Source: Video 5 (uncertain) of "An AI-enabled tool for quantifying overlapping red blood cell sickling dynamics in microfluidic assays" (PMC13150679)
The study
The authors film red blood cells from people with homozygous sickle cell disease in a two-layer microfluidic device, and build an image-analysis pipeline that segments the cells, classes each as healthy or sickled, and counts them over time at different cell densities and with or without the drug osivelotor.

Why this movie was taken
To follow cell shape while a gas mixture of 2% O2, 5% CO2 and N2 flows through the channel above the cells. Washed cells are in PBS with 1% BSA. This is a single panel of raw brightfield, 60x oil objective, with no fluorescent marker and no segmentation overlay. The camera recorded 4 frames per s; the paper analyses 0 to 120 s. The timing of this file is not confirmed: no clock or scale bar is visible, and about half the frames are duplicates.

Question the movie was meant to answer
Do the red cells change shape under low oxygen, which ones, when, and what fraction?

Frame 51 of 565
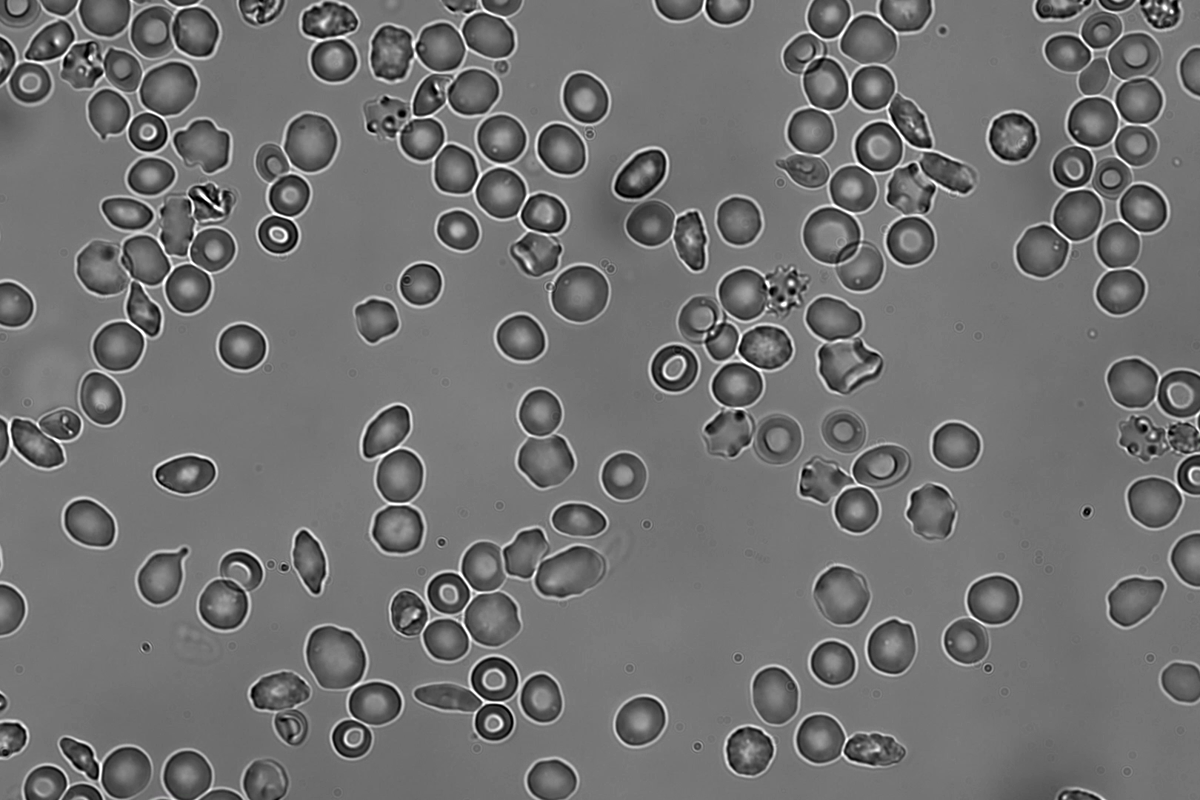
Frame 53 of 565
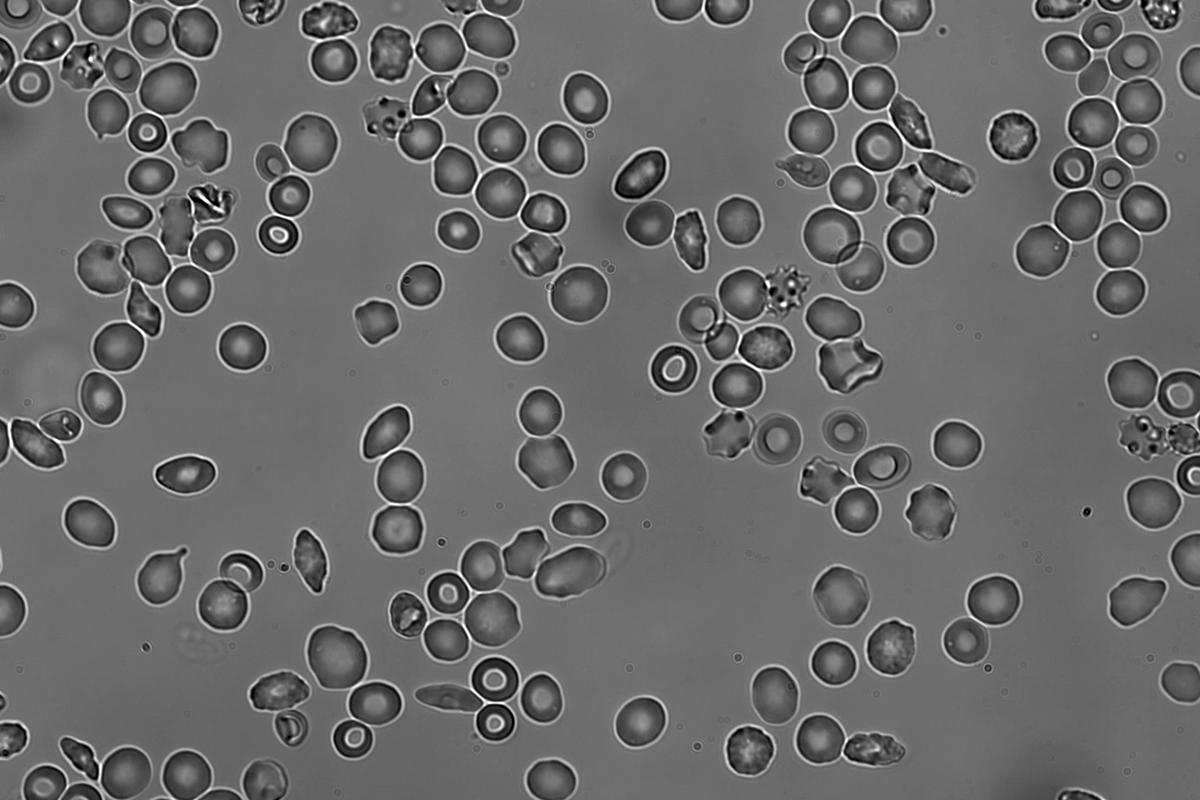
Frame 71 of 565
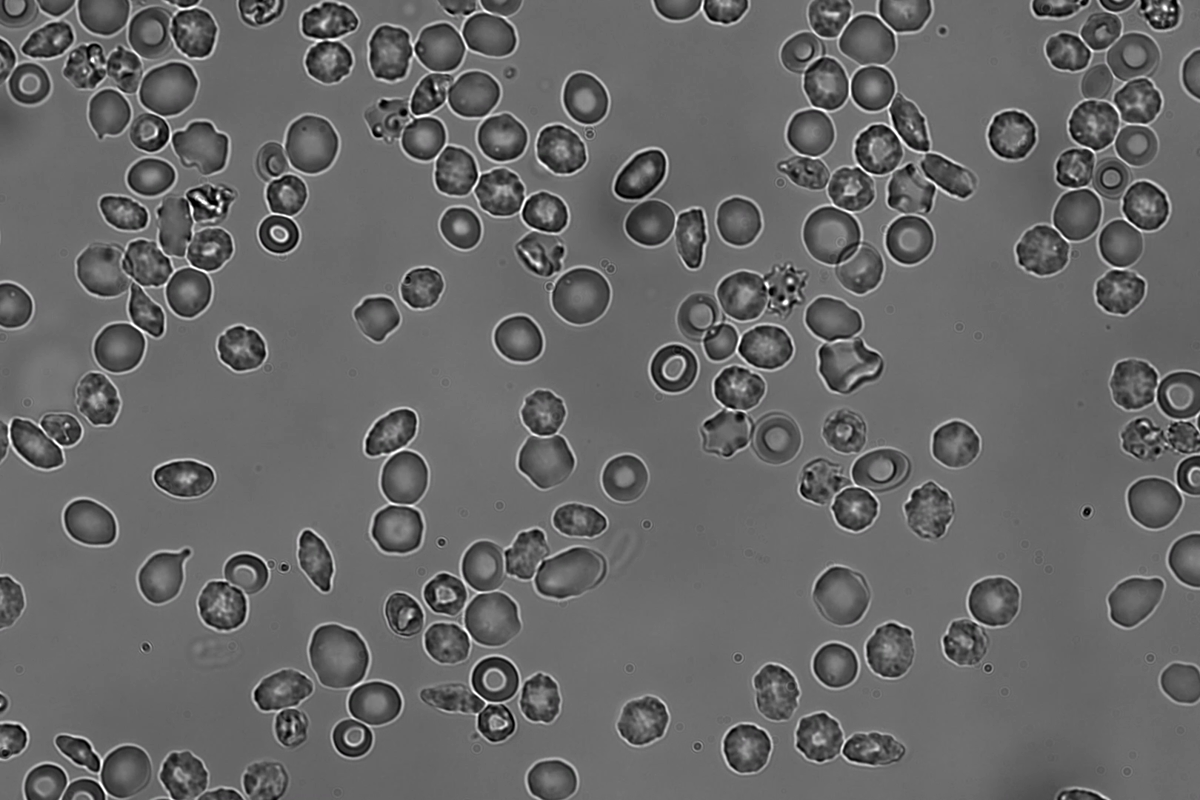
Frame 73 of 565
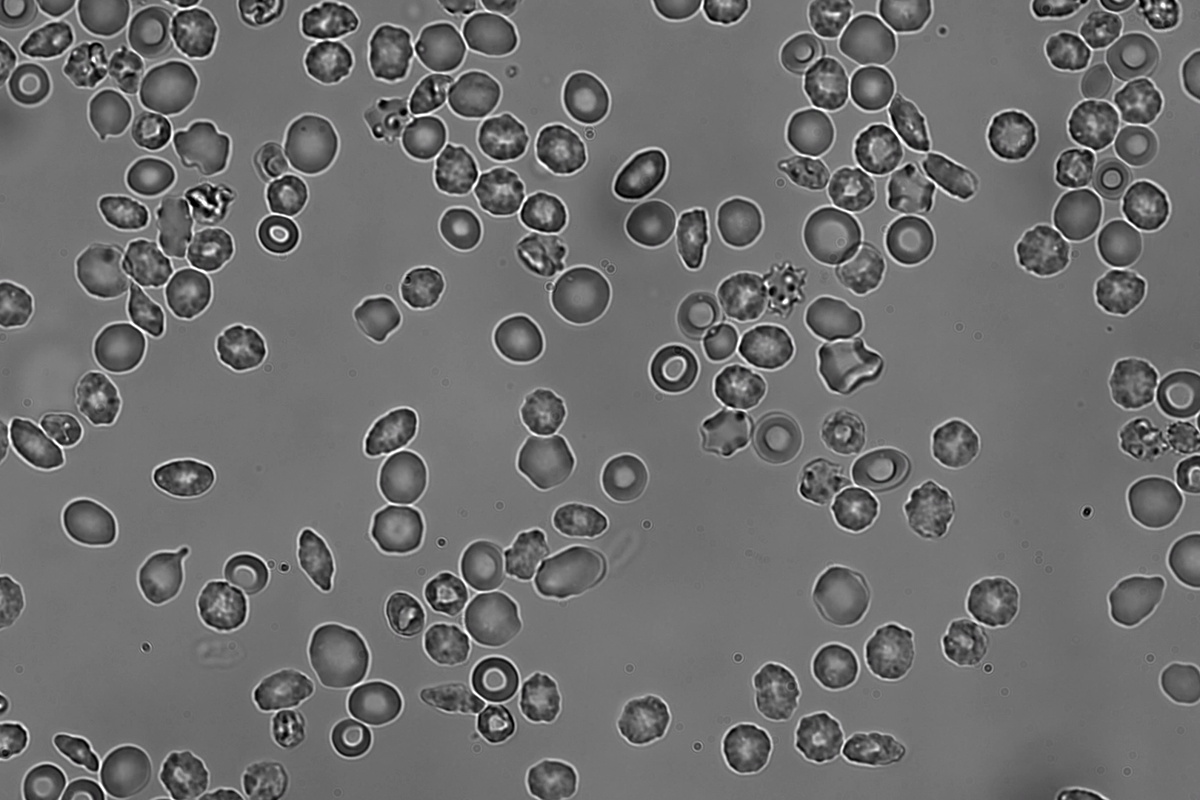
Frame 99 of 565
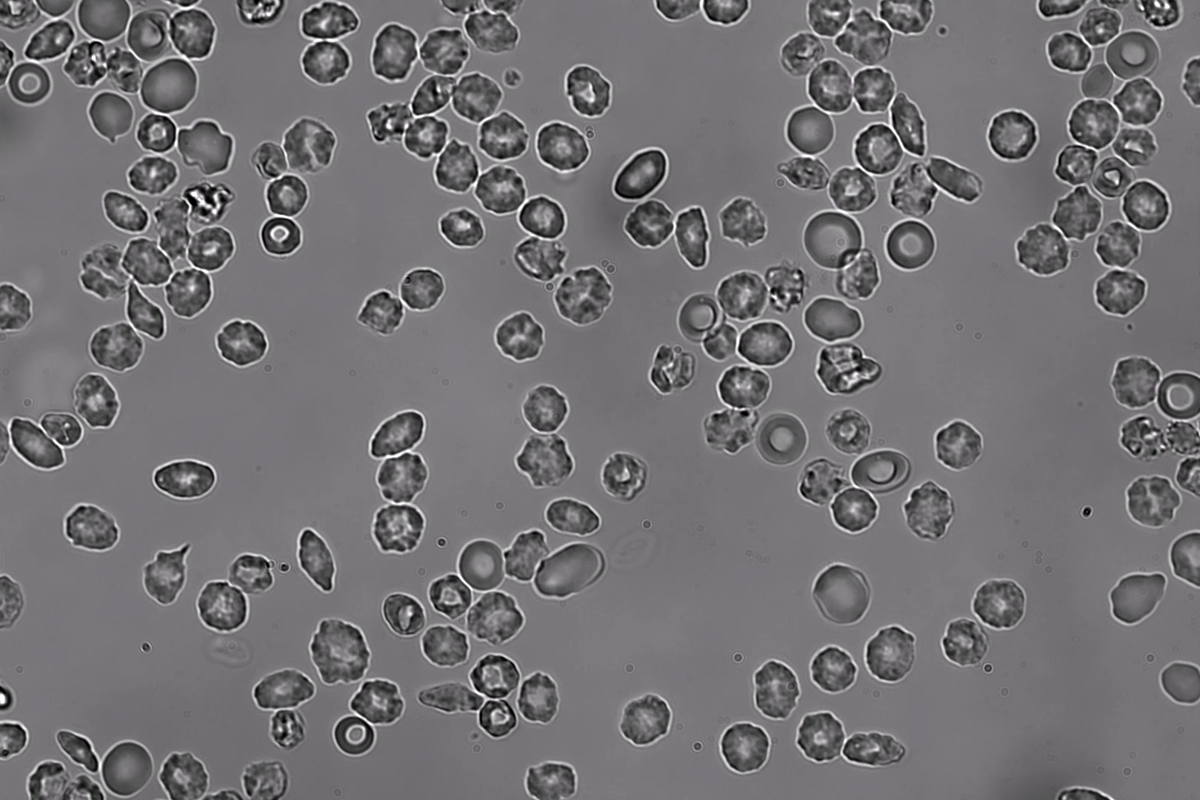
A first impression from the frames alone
Early-sickled cells become smoother again while oxygen is still low. These cells turn coarsely mottled with a jagged or scalloped rim by about frames 49-71. By about frames 81-129 they have an almost smooth, bright rim and a finer, more even interior, while later converters stay coarsely scalloped until about frame 500. My notes described the texture as setting almost at once and then holding, and they missed this second phase. HbS polymerisation is known to produce domains with liquid between them. I infer that dense cells pass through a rough, partly polymerised stage and then fill with fibres so evenly that optical contrast and membrane buckling fall. Fibre realignment, membrane relaxation or slight tilt are alternatives. If this is real, a shape classifier could score the most polymerised cells as healthy, which may help explain why the texture measure peaked near 80% while counting by eye gave about 95%.

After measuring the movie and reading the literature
Early-sickled cells do not become smooth again
Cell-by-cell measurement shows that red cells which sickle first mostly keep their rough texture while oxygen stays low; a few soften slightly, but there is no general second, smoother phase, and they look smoother mainly because cells that sickle later end up with more scalloped outlines.

When oxygen falls, sickle haemoglobin gels inside each red cell, which turns from smooth to mottled within a few frames. The first reader thought the earliest cells then become smooth again while oxygen is still low. The decisive test, a direct polymer signal, cannot be run in brightfield. What can be tested is whether roughness falls after each cell's own conversion.

Of the five named cells, one fits: the small round cell loses about 11% of its inner-rim ripple and its notched edge looks more even from about frame 97. The central oval loses 7% at the inner rim and stays mottled. The flat-topped cell dips and recovers as it turns. The slender oval changes little. The lemon-shaped cell becomes slightly rougher, with a smooth outline all along.

Across the movie the general claim fails. None of 33 early cells fell by more than a tenth in both texture and outline; 3 of 59 others did. Both rim measures fell in 3 of 35 early cells and 3 of 60 others. Texture fell by about 8% in cells of any conversion time (p = 0.90), and never-sickling cell 32 lost contrast too, so some of that is optical. A one-pixel blur would have been detected. Three other no-drug movies agree: 0/17, 0/34 and 1/40 early cells. Two results lean the other way: in s004, outline alone fell in 9/34 early cells against 1/51 others, and in the main movie the edge-ripple ratio rises with conversion time. Three named compact cells also escaped my automatic timing. The drug movie was too noisy to test.

What holds is narrower. Cells converting earlier have less scalloped outlines at plateau in four of four no-drug movies (rho 0.36 to 0.61; n = 92, 35, 85, 85), also after allowing for starting roughness and size. This is partly present at once and partly later roughening of late cells, and rim-intensity ripple does not show it just after conversion. It could have given the impression of smoothing (inference). Faster gelation in concentrated cells is a plausible cause, consistent with the steep concentration dependence of delay and with shape depending on deoxygenation rate, but untested here.

The source paper reports counts. Its Case 2, this movie, stays near 95% sickled; Fig S1B ends at 161 predicted against 164 manual sickled cells, and Fig 8A sensitivity stays about 0.99. Softening therefore does not make its classifier score cells as healthy.

Verdict: slight softening in a few early cells is seen; a general second phase is not.

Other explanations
1. True second phase in which dense cells fill evenly with fibres (about 5% as a general process). Against: no early-specific fall, 0/33 cells with joint texture and contour fall; lemon cell 89 rises. Untested: polymer itself.

2. Minor relaxation of first rim ripples in a minority of cells (about 40%). For: cells 45, 81, 55; 3/35 early cells fall in both rim measures; s004 contour 9/34 early vs 1/51. Against: 3/60 other cells do so too; not in cell 89; 5-20% in size.

3. Focus or illumination drift contributing to the shared texture fall (about 35%). For: never-sickling cells 32 and 91 lose contrast. Against: cell 83 flat, debris changes little.

4. Turning, tilt or changing contact in individual cells (about 50% as contributor). For: 105 turns as its values dip; 81 rotates and leaves a neighbour. No tilt measure was possible.

5. Measures too insensitive or sample biased against compact early cells (about 15%). For: 81, 105, 89 missed by the conversion rule; contour blind in touching cells. Against: 1 px blur lowers edge ripple by 27%, and rim measures include these cells.

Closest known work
PMC11008125 (opened, passages) is nearest: single sickle cells in a gas-controlled microfluidic assay; sickled cells called dark and coarse in texture, cells converting at different times, morphology said to depend markedly on deoxygenation rate (citing Asakura & Mayberry 1984, Horiuchi 1988). Differs: no rim roughness against each cell's own conversion time in the passages read. Left over: only the per-cell correlation of outline roughness with conversion time, a small quantitative addition.
PMC7334536 (opened, passages): very steep concentration dependence of the delay before fibres; nothing on outline roughness in the passages read.
PMC13150679 (source): counts and segmentation only.
PMC10419148, PMC4992839, PMC10046210: seen in searches 33-36, not opened.

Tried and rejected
Contour harmonics 5-30 were dominated by elongated shape; replaced by harmonics 9-30 plus rim intensity ripple. Correlating texture ratio with conversion time gave rho 0.02, p = 0.89; edge-ripple ratio gave 0.30, p = 0.003, against my reading in direction but with early median near 1. My earlier wording 'smoother from the start in four movies' was narrowed after testing: baseline-subtracted early roughness holds in two of four. The first pooled focus reference contained weakly changing cells; three never-sickling cells were used instead. Conversion frames of 81, 105, 89 were set by eye. Restricting to conversions before frame 300, to drop likely false late steps, left the plateau correlations at 0.36-0.61. Drug movie ratios were too noisy.

